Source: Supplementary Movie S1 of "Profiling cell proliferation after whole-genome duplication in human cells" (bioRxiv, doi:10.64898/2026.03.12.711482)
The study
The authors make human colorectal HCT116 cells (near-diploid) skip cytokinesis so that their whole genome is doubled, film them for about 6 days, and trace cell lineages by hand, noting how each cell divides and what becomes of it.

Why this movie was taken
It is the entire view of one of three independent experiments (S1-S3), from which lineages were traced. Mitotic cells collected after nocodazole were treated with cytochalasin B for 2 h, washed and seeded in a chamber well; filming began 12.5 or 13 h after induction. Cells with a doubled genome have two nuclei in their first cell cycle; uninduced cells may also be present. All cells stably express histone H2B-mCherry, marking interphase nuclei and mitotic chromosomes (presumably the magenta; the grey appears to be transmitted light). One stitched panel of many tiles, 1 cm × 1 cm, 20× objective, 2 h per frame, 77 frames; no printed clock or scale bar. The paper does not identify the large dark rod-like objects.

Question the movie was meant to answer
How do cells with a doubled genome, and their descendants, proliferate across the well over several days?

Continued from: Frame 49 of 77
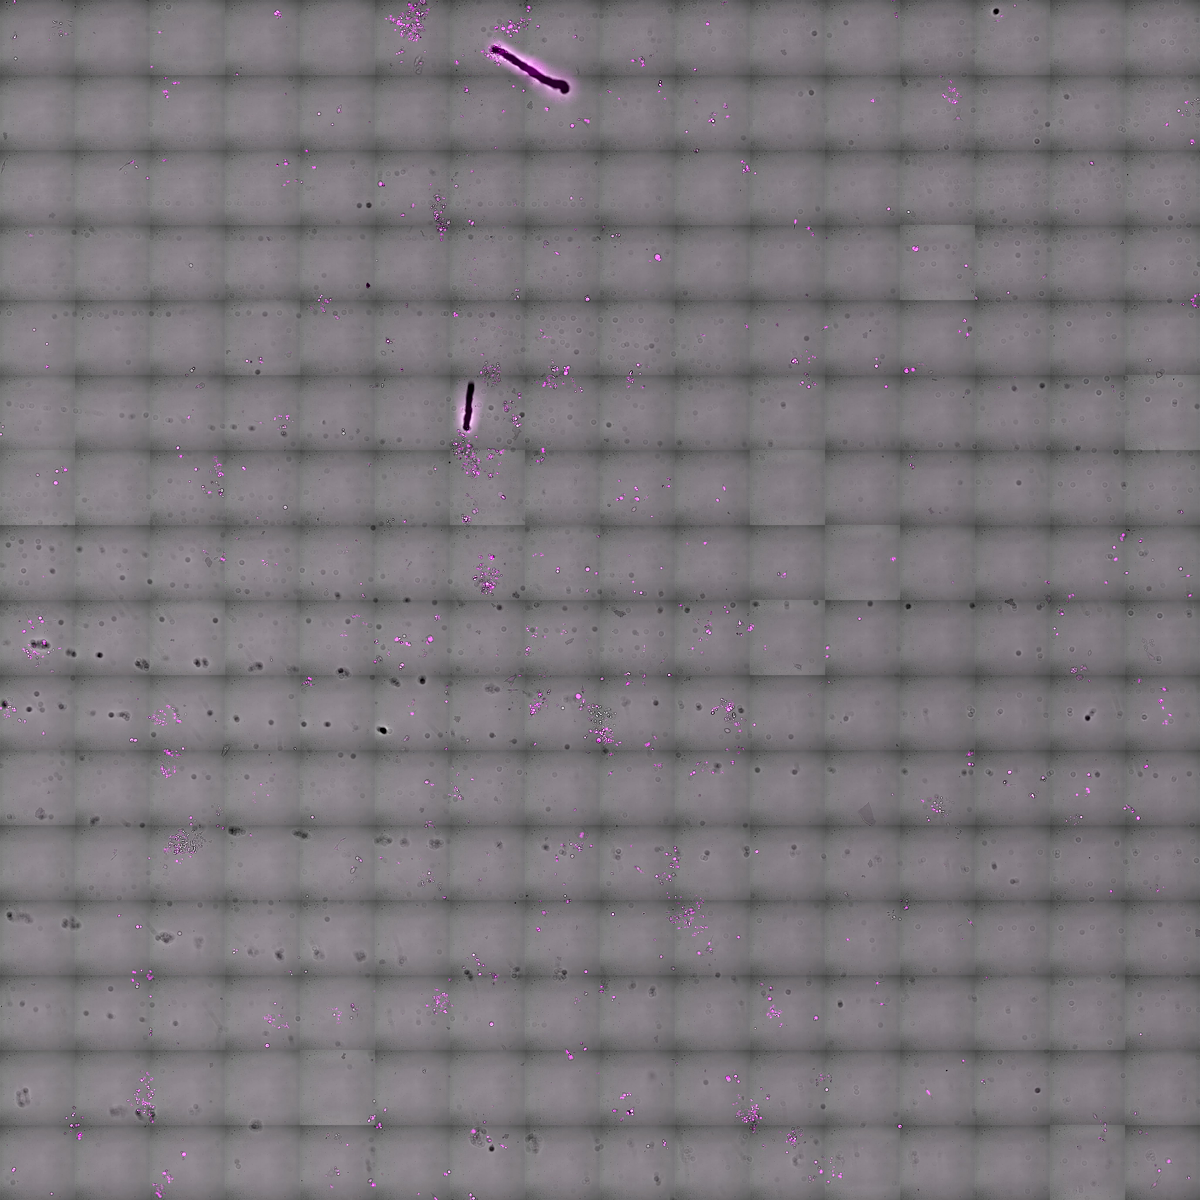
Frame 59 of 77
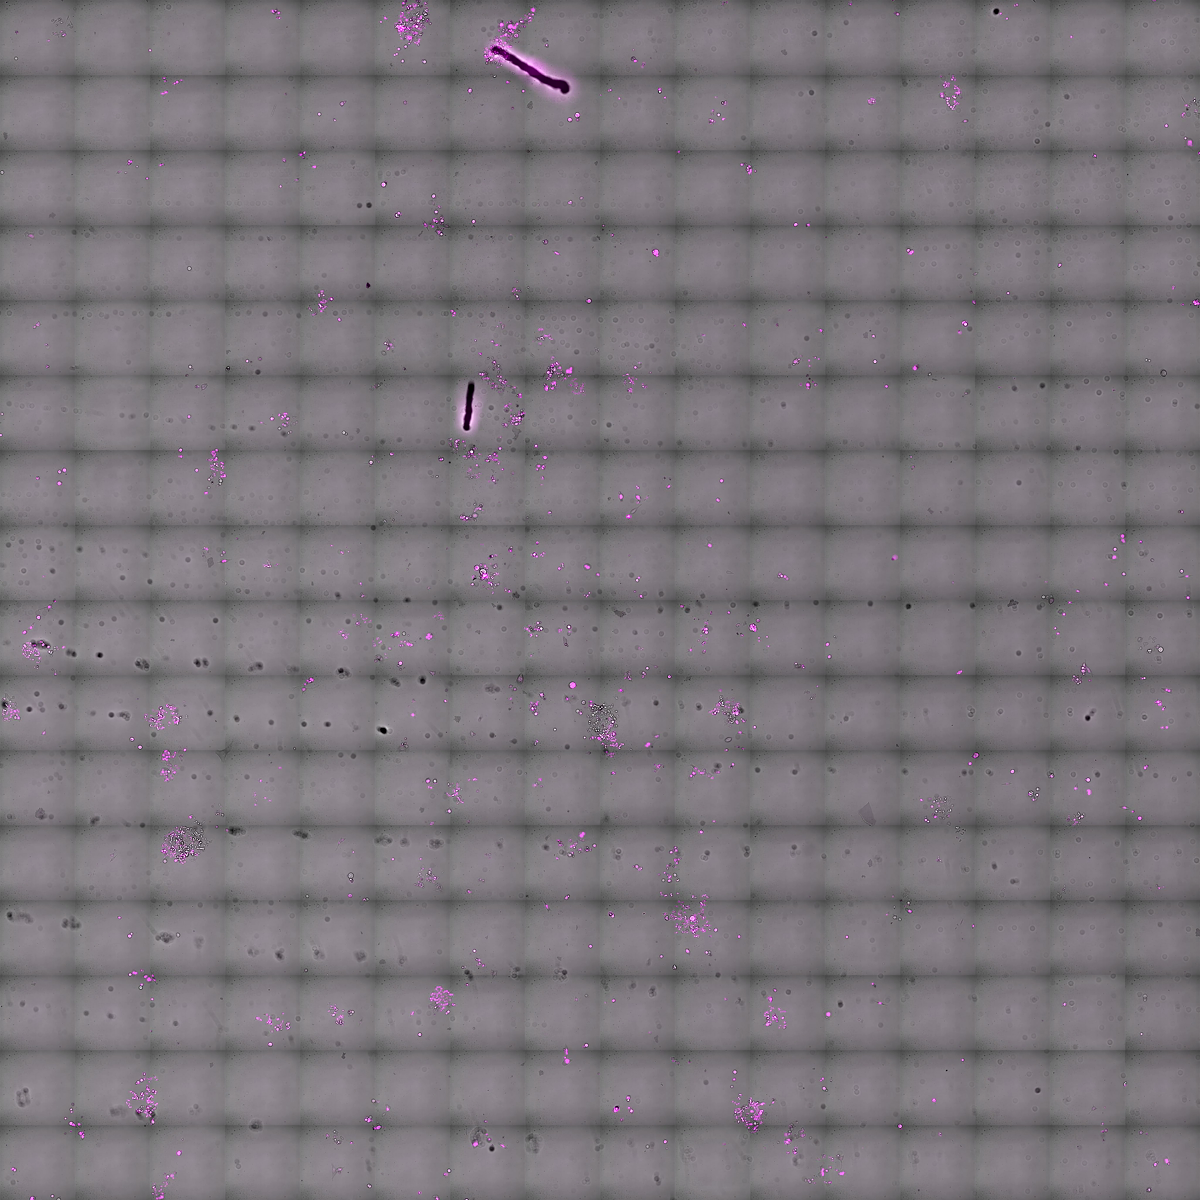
The attached families that were already growing keep compounding, while many small ones still do not. By about 129 h, roughly one further HCT116 cycle, H2B-mCherry nuclei form fuller, more compact patches left of the larger rod, at that rod's near end, and in several groups low in the well. These gains accumulate in place over 20 hours, which fits repeated division with adhesion retaining daughters. Across the well, total histone signal rises by about 30%, far less than a doubling, so the expanding families are a minority. The bright site above and right of the smaller rod still does not expand.

The column behaves differently: the group beneath the smaller rod spreads sideways early and then thins, while the mass farther below contracts into a small knot with refractile cells. Redistribution, detachment or death could all contribute.

The refractile, histone-poor patch below the well's centre adds cells throughout and covers more than half as much ground again, and a similar area now expands within the big lower-left family. Dying cells would not accumulate in place like this beside growing neighbours, so these are probably living, dividing cells that lack the reporter.

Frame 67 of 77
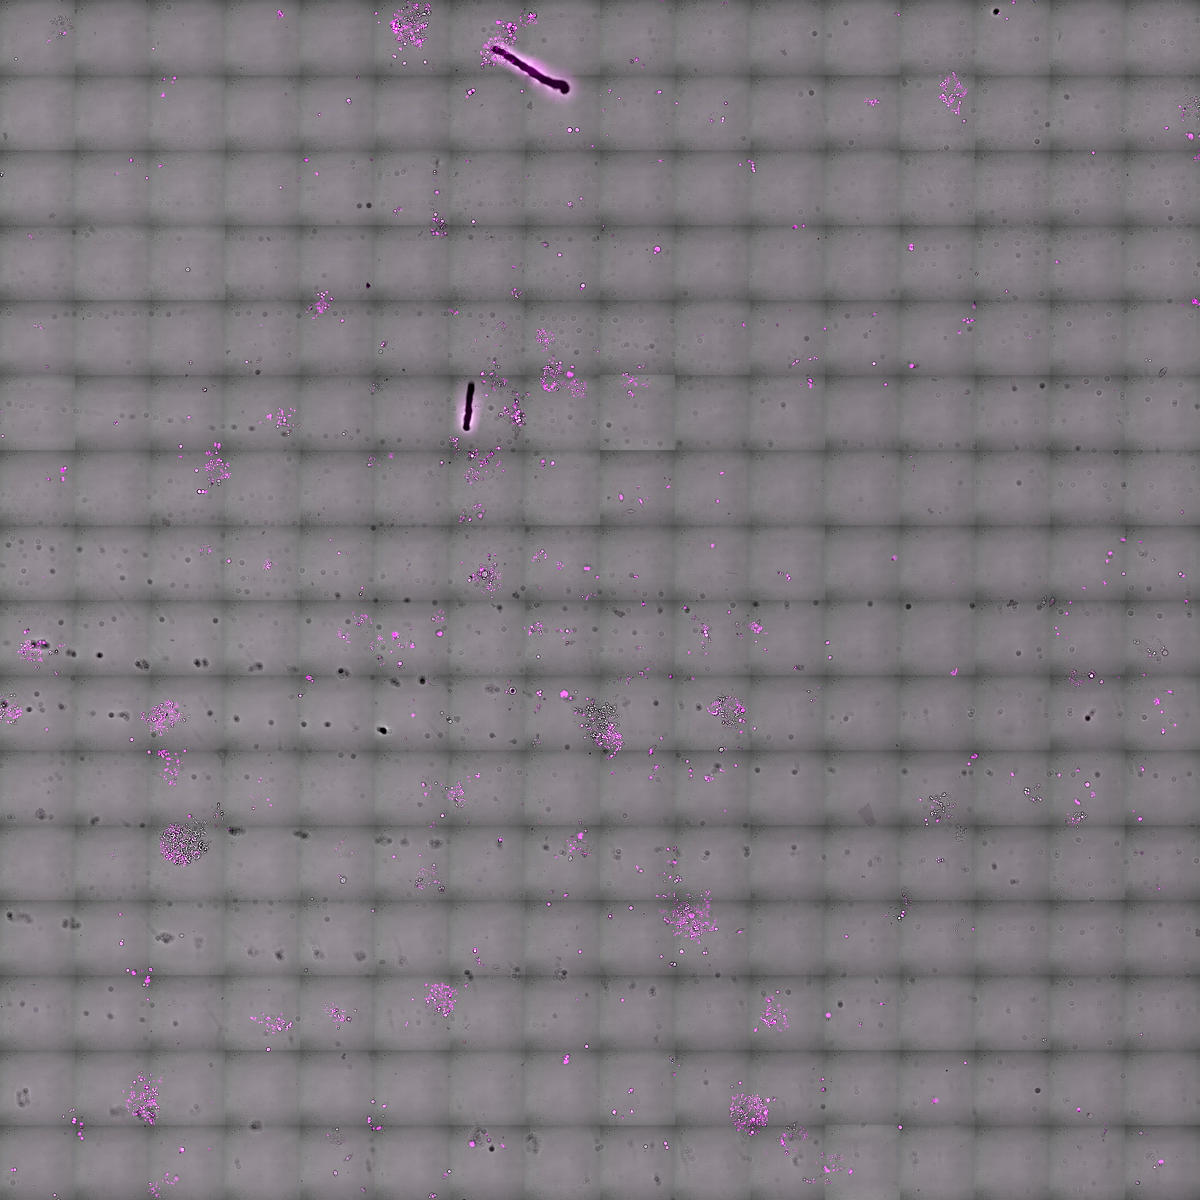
The established families are still compounding as the film reaches about 145 h. Over 16 hours, H2B-mCherry nuclei fill in a rounder, wider colony near the bottom of the well, and the big lower-left family, the one left of the larger rod and the groups just right of the smaller rod also become fuller. Steady gains in place fit continued division, with outer cells spreading into free space. The bright site above and right of the smaller rod remains one compact body, so the stalled lineages are not catching up.

Just above and left of the refractile patch below the well's centre, one bright histone-positive body enlarges by about a quarter and becomes lobed without resolving into daughters. A cell replicating its DNA without dividing could do this, though a clump of rounded cells could too.

The refractile patch grows by about a third and its histone-positive neighbours become denser, so labelled and unlabelled cells are proliferating side by side. Toward the right side of the well, another mostly unlabelled family grows the same way, next to a second group with almost no labelled nuclei. Death cannot explain that; reporter loss, or founders that never expressed it, can. In the column, the lower knot loosens again, so its earlier contraction was reversible.

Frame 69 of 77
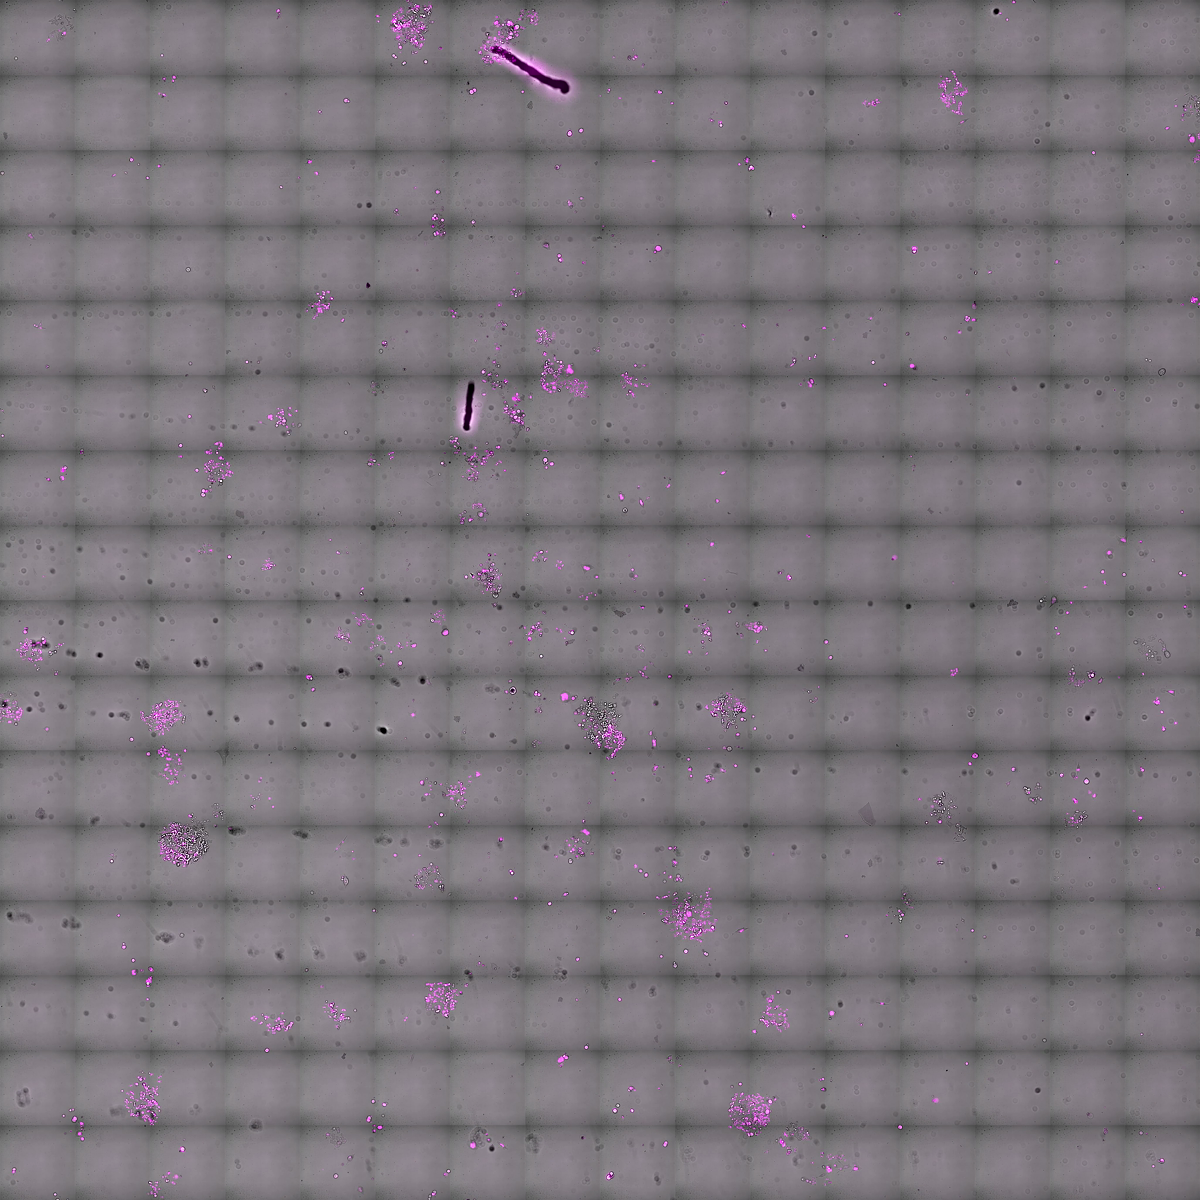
At about 149 h, proliferation continues too slowly to show across most of the well: four hours is a small part of an HCT116 cycle, and the large families and the stalled bright site above and right of the smaller rod look much the same.

The clearest change is the loss of a giant cell from a loose family left of the well's centre. Its large, bright, lobed H2B-mCherry body is intact for the first two hours and gone two hours later, together with more than half of the histone signal at that spot. No new points appear around it; the smaller nuclei nearby were already there. Division would have conserved the chromatin among daughters, so detachment or death is much more likely. Giant size therefore does not secure survival.

The enlarged bright body beside the refractile patch still has not divided, and its outline has become more lobed. That hints at one attached, flattened cell with a very large, multilobed nucleus more than a clump of round cells, though a clump remains possible. The refractile cells there loosen slightly but stay together, as they would if still attached.

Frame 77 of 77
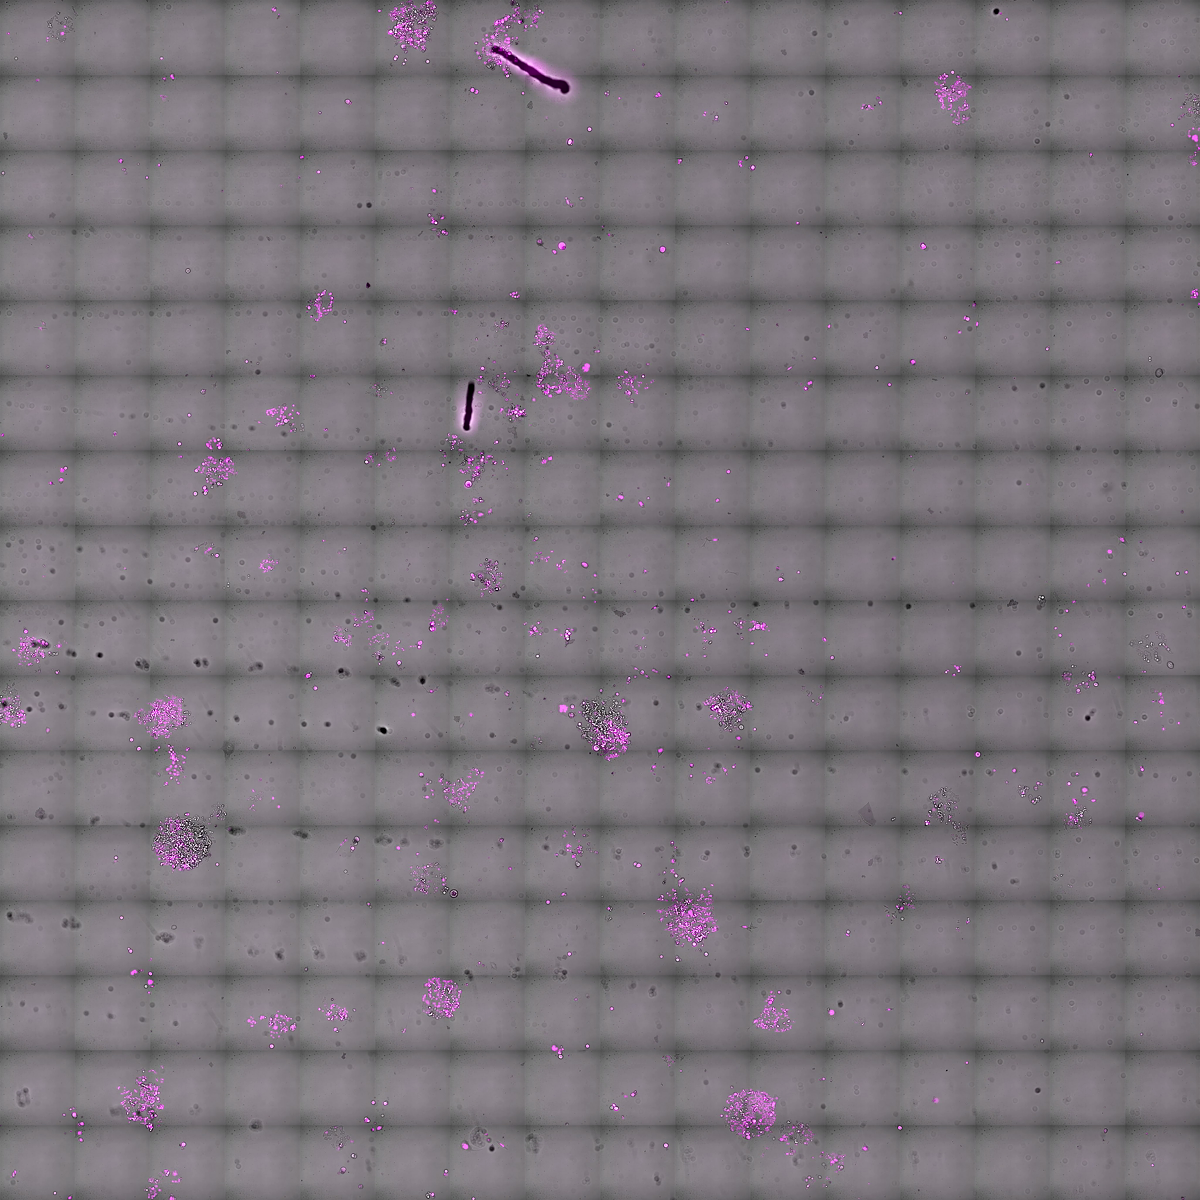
Proliferation ends the film, at about 165 h, as uneven as it has been since the second day. Over these 16 hours, families already growing gain H2B-mCherry nuclei in place. The family below and left of the well's centre widens steadily into a fan, those left of and below the refractile patch fill in, and the bottom colony becomes denser. Repeated division with adhesion and outward spreading explains this best. Many small sites, including the bright one above and right of the smaller rod, stay compact. That one is still a single smooth body with no rise in H2B signal, as a giant arrested cell would be.

The enlarged bright body beside the refractile patch shifts about 0.1 mm and spreads over about a quarter more area, yet never resolves into daughters. Growth without division, as in endoreplication, remains plausible, though a cell clump is not excluded.

Histone-poor cells in that patch and the lower-left family keep multiplying beside labelled neighbours, each unlabelled area growing by a third to a half. Viable cells without the reporter explain this; death does not. Expansion is thus concentrated in a minority of sites, but ploidy and individual fates need traced, higher-magnification lineages.

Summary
Cytochalasin B blocks the actin-based furrow, so a mitotic cell keeps both chromosome sets and twice the centrosomes. In other work, about 91% of binucleated HCT116 cells then enter mitosis and 29% of those mitoses are multipolar (PMC3208627); extra centrosomes can also activate p53 through the PIDDosome (PMC5287111). At about 13 h, roughly 150 H2B-mCherry points lie scattered at some 135 sites. Between about 21 and 33 h the points double, mostly beside existing founders, as a first wave of divisions would do. Growth then slows: the next doubling takes some 46 h, and the last 86 h bring little more than another, though crowding hides some nuclei. A minority of families become dense colonies, while many sites stay at one or a few nuclei. Some lineages end as single giant cells. From about 81 to 97 h, cells in a column around the smaller rod arrive and shift too quickly for crawling or division, so they were probably loosely attached and carried passively.

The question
The movie answers this partly. It clearly shows uneven proliferation: sparse founders in frame 1, a first wave by frame 11, families of different sizes by frame 38, and dense colonies among small, stalled sites in frame 77. The paper's other two experiments (S2, S3) end with the same mix of a few colonies and many small sites. It does not show whether doubled cells cause the unevenness: founder ploidy cannot be read at this scale, and uninduced cells may head some colonies. Two-hour sampling misses many mitoses, so I cannot tell bipolar from multipolar divisions, and rarely arrest from death. Redistribution around frames 36–43 blurs ancestry in the column. Tracing full-resolution lineages from binucleate founders, alongside untreated controls, is needed.

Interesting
1. Some lineages stall as giant cells. The founder above and right of the smaller rod rounds up at about 43 h, returns as one lobed body without separate daughters, gains about half as much H2B signal again by 79 h and then stays single and flat to the end. Another body, beside the central refractile patch, more than doubles in area from 109 h without dividing. A third vanishes at 149 h without leaving daughters. Mitotic slippage or repeated failed cytokinesis could produce them; a cell clump is not excluded for the second. Confidence: moderate to high that they do not divide, low for the mechanism. Test with DNA content, EdU and fast imaging of the rounding event.

2. Cells without visible histone reporter proliferate. The refractile area below the well's centre roughly triples from frame 49 to 77, and similar areas grow in the lower-left family and in a family toward the right. Next to the last, a group with almost no labelled nuclei arises. Reporter silencing, loss of its chromosome through missegregation, or founders that never expressed it could explain this. Confidence: high that they grow, low for the cause. They would be missed by counting histone alone. Test with a DNA dye and transgene copy number by FISH.

3. Some families shrink after expanding. One right of and below the smaller rod goes from about 12 resolved points in frames 41–49 to 5 by frame 77, and the survivors are large. Death of daughters, detachment or merging of nuclei would look similar. Confidence: moderate for shrinkage, low for mechanism. Test with lineage tracing plus caspase and p53 reporters.

